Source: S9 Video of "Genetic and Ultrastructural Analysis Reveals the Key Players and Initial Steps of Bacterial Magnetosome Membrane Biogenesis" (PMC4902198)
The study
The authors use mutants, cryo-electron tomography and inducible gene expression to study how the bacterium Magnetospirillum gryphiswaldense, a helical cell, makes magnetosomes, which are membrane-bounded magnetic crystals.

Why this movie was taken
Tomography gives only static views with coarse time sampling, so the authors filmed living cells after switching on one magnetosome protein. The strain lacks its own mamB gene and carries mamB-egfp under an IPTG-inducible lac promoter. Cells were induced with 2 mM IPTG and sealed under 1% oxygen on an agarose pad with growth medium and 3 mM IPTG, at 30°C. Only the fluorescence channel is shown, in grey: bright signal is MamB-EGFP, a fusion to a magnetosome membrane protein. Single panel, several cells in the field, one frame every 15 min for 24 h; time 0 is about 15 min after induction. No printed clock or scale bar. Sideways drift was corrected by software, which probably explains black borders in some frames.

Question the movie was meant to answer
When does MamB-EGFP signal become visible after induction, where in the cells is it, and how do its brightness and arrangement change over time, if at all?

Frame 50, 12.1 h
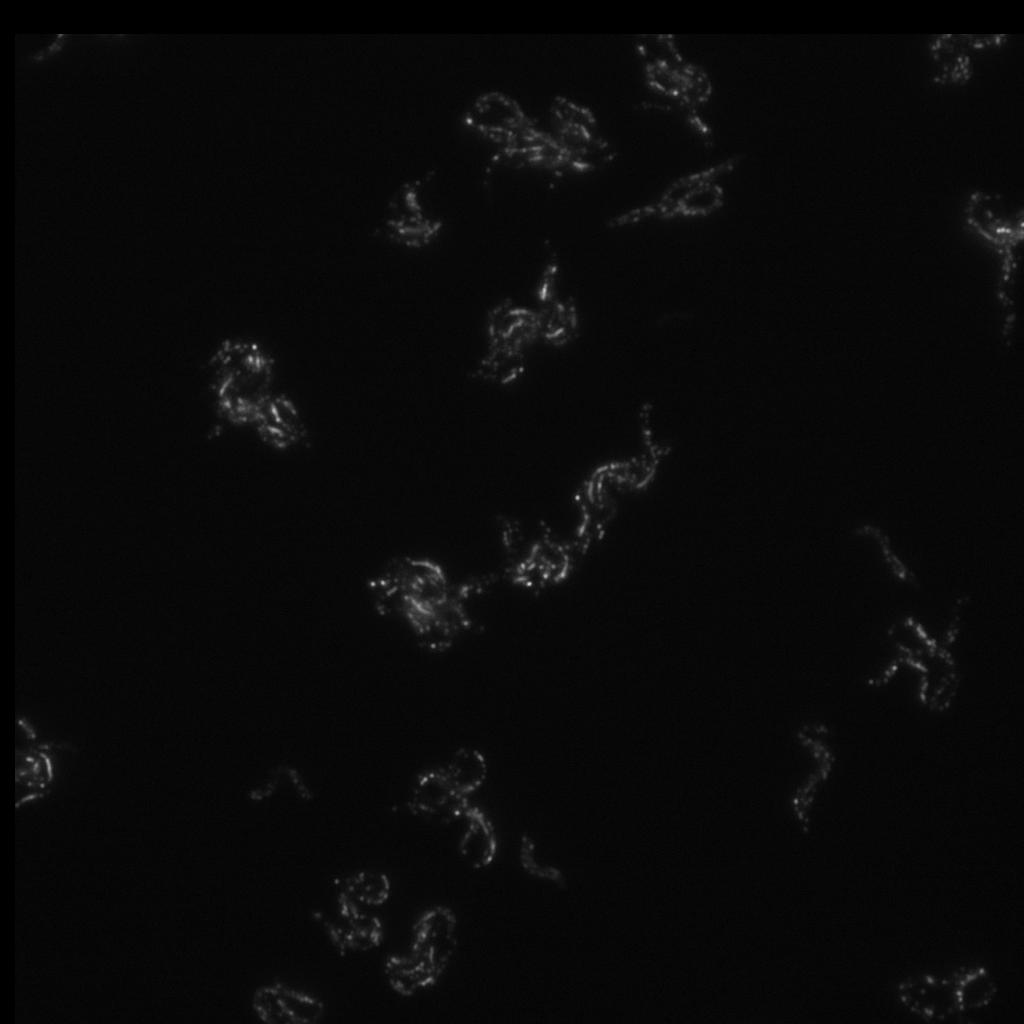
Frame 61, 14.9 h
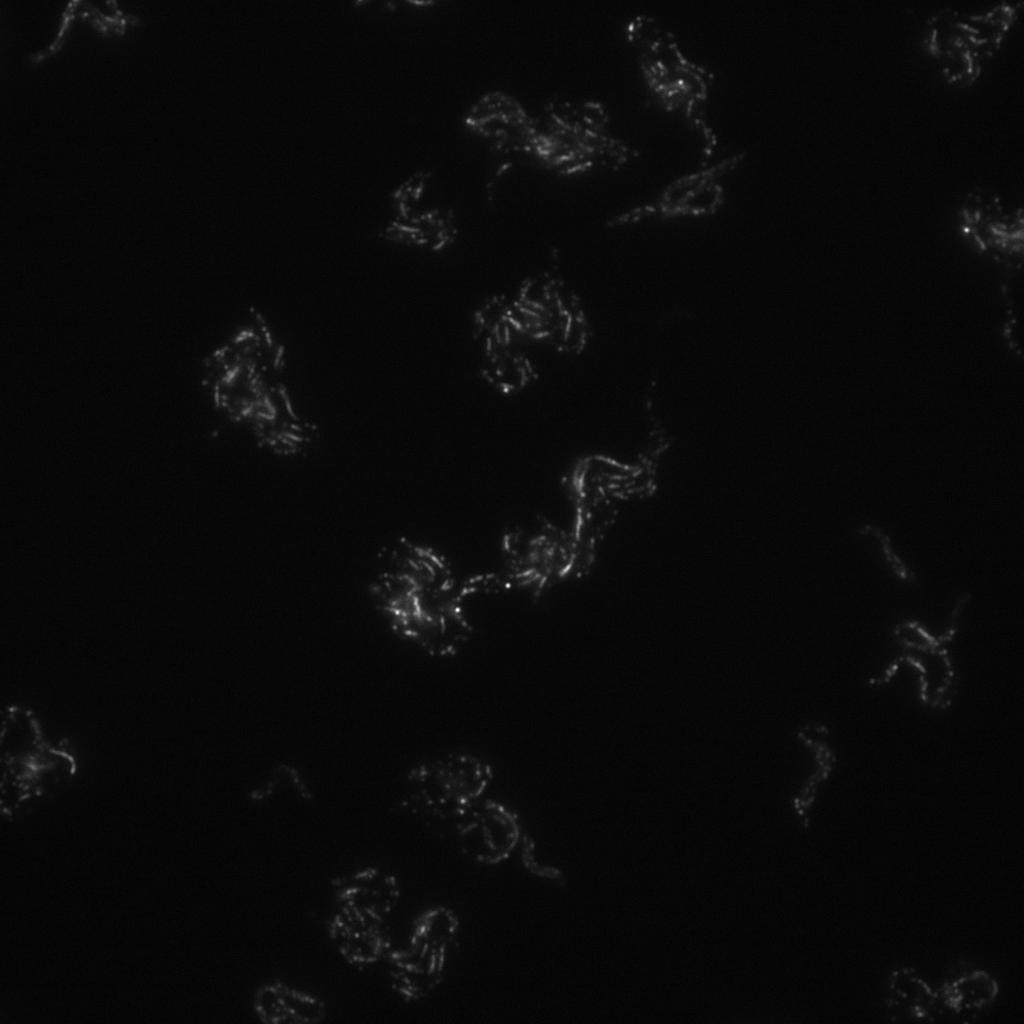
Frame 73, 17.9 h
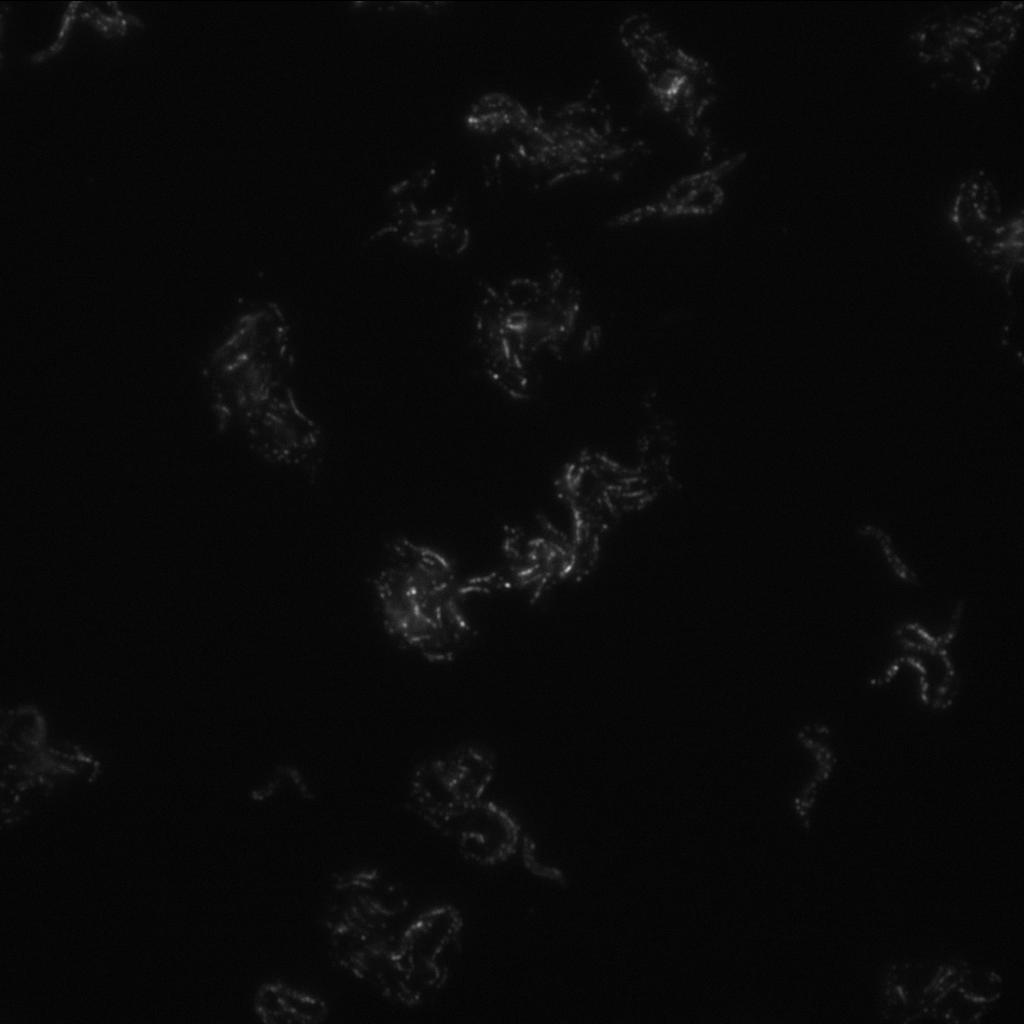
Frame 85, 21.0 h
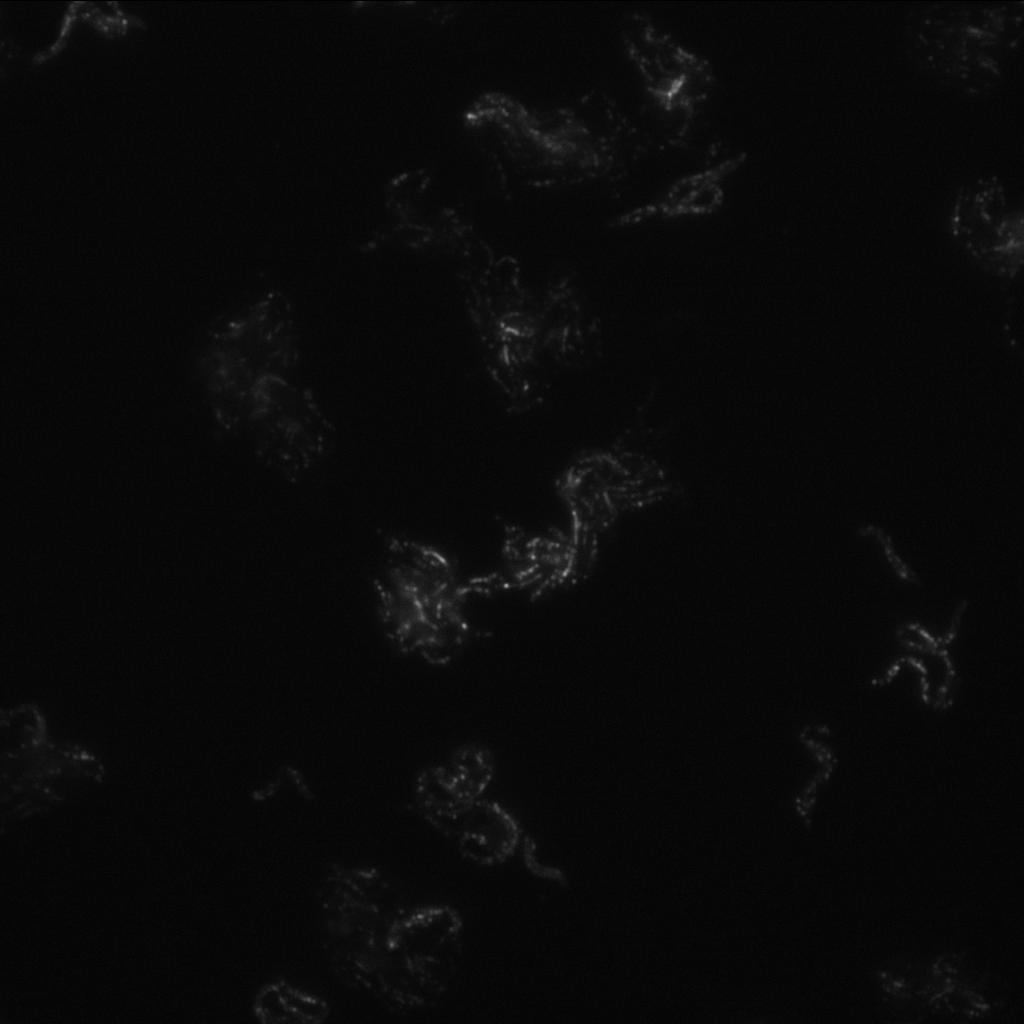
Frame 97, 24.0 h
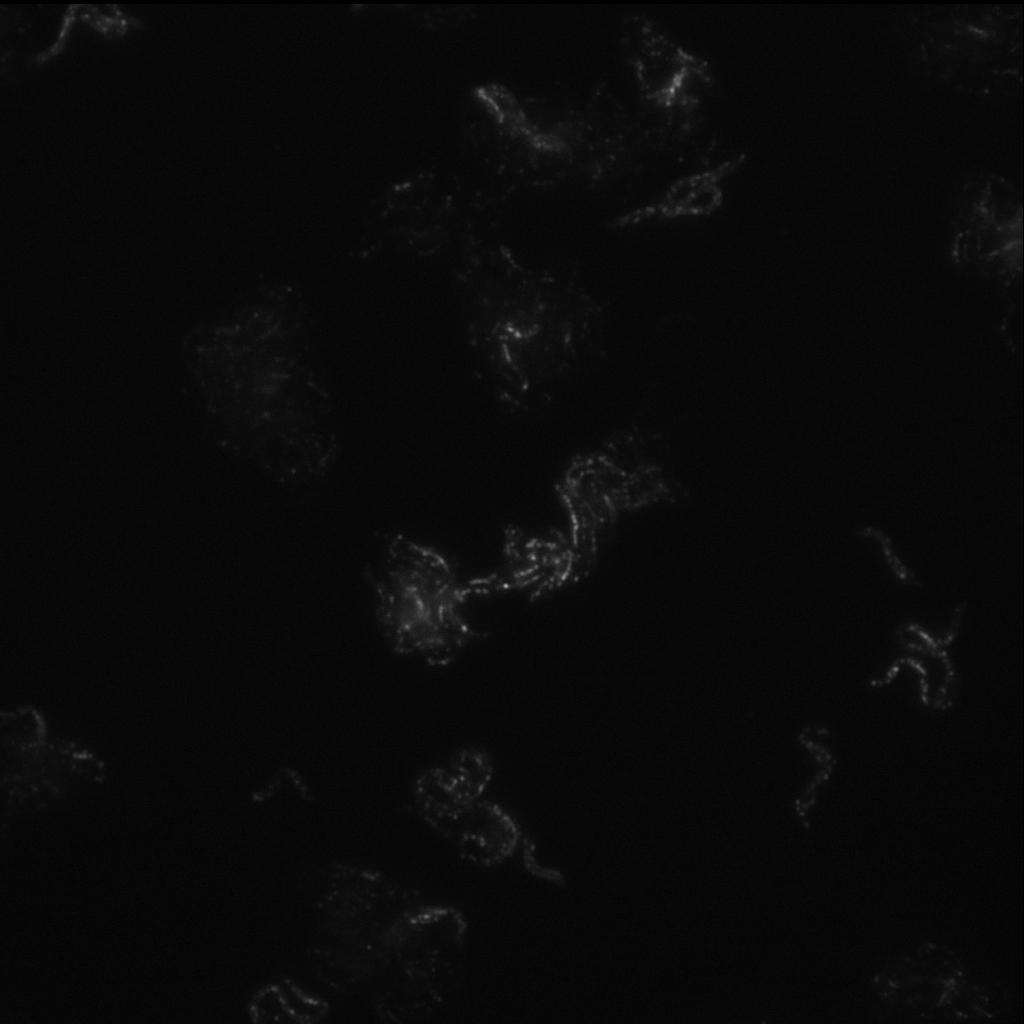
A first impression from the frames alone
Two bright rods persist nearly in place while the surrounding cells fade. Seen: from about 17.7 h to the end, two rods at a steep angle to each other stay bright in nearly the same place, while rods around them dim and the cluster edge spreads outward. Inference: they probably lie in one or two cells that stopped growing and kept old MamB, so the microcolony splits into old-array holders and diluted descendants. An alternative is a stable array passed whole to one daughter at each division, which would be unequal inheritance without growth arrest. The movie cannot separate these, because cell outlines are missing.

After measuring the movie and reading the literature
Two glowing rods stay while neighbours fade
In one bacterial microcolony whose glow is fading, two bright rods of a magnet-organelle protein keep about 85% of their light for six hours, as arrays do in cells that are not growing; the likeliest reason, not shown directly, is that they sit in one or two cells that stopped dividing.

The observation is real; the proposed cause cannot be tested with this movie. No outlines, lineage, old-protein label or Z-stack exist for this cluster.

Seen. From frame 72 to 97 two rods in the upper-centre cluster stay sharp in nearly the same place. They keep 86% and 84% of their local light, while the rest of that cluster drops to 61% in mean and 56% at its 99th percentile. The lower rod stays 18 pixels long and does not split. Both are older than reported, visible from about frames 52-56. They shift 5-10 pixels and the upper one turns, so 'nearly in place' is fair.

Counts. With one-to-one linking, 57 of 67 bright peaks last through the window in six little-changing regions, but only 19 of 155 in eight fading clusters, 17 of which keep at least 70% of their brightness. Six of eight fading clusters hold at least one such peak; the left cluster, which is the published example, has 0 of 25. In the upper-centre cluster the linker finds two of 26: the upper rod and a third spot. It loses the lower rod, which is plain by eye, so these are lower limits. All come from one movie; S10 is a crop of it.

Inferred. The rods lose light at the pace of arrays in cells that change little, and regions that spread more fade more. The simplest reading is one or two cells that have stopped or nearly stopped dividing while others dilute their protein. In the bottom cluster a cell-shaped outline keeps its beads as neighbours fade, a single supporting example.

Against. Dilution should conserve total light, yet fading clusters fall to 0.61-0.91 of their total, references only to 0.82-1.03. Loss of protein, bleaching or defocus must contribute. Two persistent peaks in other clusters brighten, to 1.64 and 1.23 of their start, which retention cannot explain. One reference cell also fades without spreading. The cluster spread only 31%, so missing one division would be unremarkable. I therefore put arrest at about 55%, focus at 17%, and unequal inheritance at 12%; the last is disfavoured by near-equal chain partition in wild-type cells of this species.

The paper already states that linear signals could still be seen in some cells after fading began. Its figures of this experiment show only the left cluster; S7 and S9 Figs do not bear on it. That non-dividing cells keep fluorescent protein is known in E. coli. What remains is a small unreplicated contrast between clusters, which the authors' full-field bright-field images could settle.

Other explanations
Focus / stacking, about 17%: the rods stay in the focal plane while others leave it. For: widefield, no Z-stack described for the time-lapse, central haze, total light falls more than in references, some peaks brighten. Against: reference cells stay sharp to frame 97; cluster-edge cells that look sharp are also dim (by eye).

Unequal inheritance without arrest, about 12%: an old array passed whole to one daughter. For: cannot be excluded without outlines. Against: in wild-type MSR-1 with MamC-EGFP, 83% of divisions split chains near-equally, missegregation about 7%, new chains move to midcell in about 61 min, doubling 240-280 min (PMC5059902). Different strain and reporter.

Selective loss elsewhere, about 8%: MamB-EGFP turned over or bleached faster in other cells, with assembled rods protected. For: net loss of total light in fading clusters. Against: nothing tests it.

Overlap of neighbouring rods or continued synthesis, about 7%. For: peaks that brighten, U's unchanged peak. Against: U net flux falls 14%, like references.

Frame jumps, display scaling, saturation, uniform bleaching, about 1%: no jump in frame differences; rod peaks about 60-110 of 255; reference cells lose little.

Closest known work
Nearest: PMC4902198 (source, opened): same movie, states linear signal persists in some cells after the fade.
PMC2377270 (opened): E. coli GFP dilution; non-dividing cells keep GFP while dividing cells lose it. Same principle; soluble GFP, flow cytometry, other species.
PMC5059902 (opened): MSR-1 MamC-EGFP chains split evenly and move to midcell; MamK D161A lets one daughter inherit the chain. Same organelle and species; about one cell cycle, no holders in microcolonies in passages read.
PMC5550748 (opened): AMB-1 magnetosomes static in cells and shared equally; other species.
PMC5042079 (search abstract only): fluorescence dilution reporter for non-replicating mycobacteria.
Left as new: only the within-field contrast and counts (17 of 155 peaks, 6 of 8 fading clusters), without a proven cause. Nine searches of titles and abstracts (31 among them) gave no paper on label-holding cells in Magnetospirillum microcolonies.

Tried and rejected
Uniform bleaching: rejected, six little-changing regions keep 0.82-1.03 of total. Drift: about 1-2 px residual. First survival count by local-maximum following: discarded, several followers were captured by the rods; replaced by one-to-one linking, which itself misses L. Earlier view that the small top-left cluster has no holder: dropped, it has 2 of 11 peaks. Dilution as the whole cause: dropped, totals fall too far. Rod separation as a growth test: uninformative. L before frame 64: automated fit failed, visual continuity only. The Top cluster as the meant location: checked, no pair of steep-angled rods there.

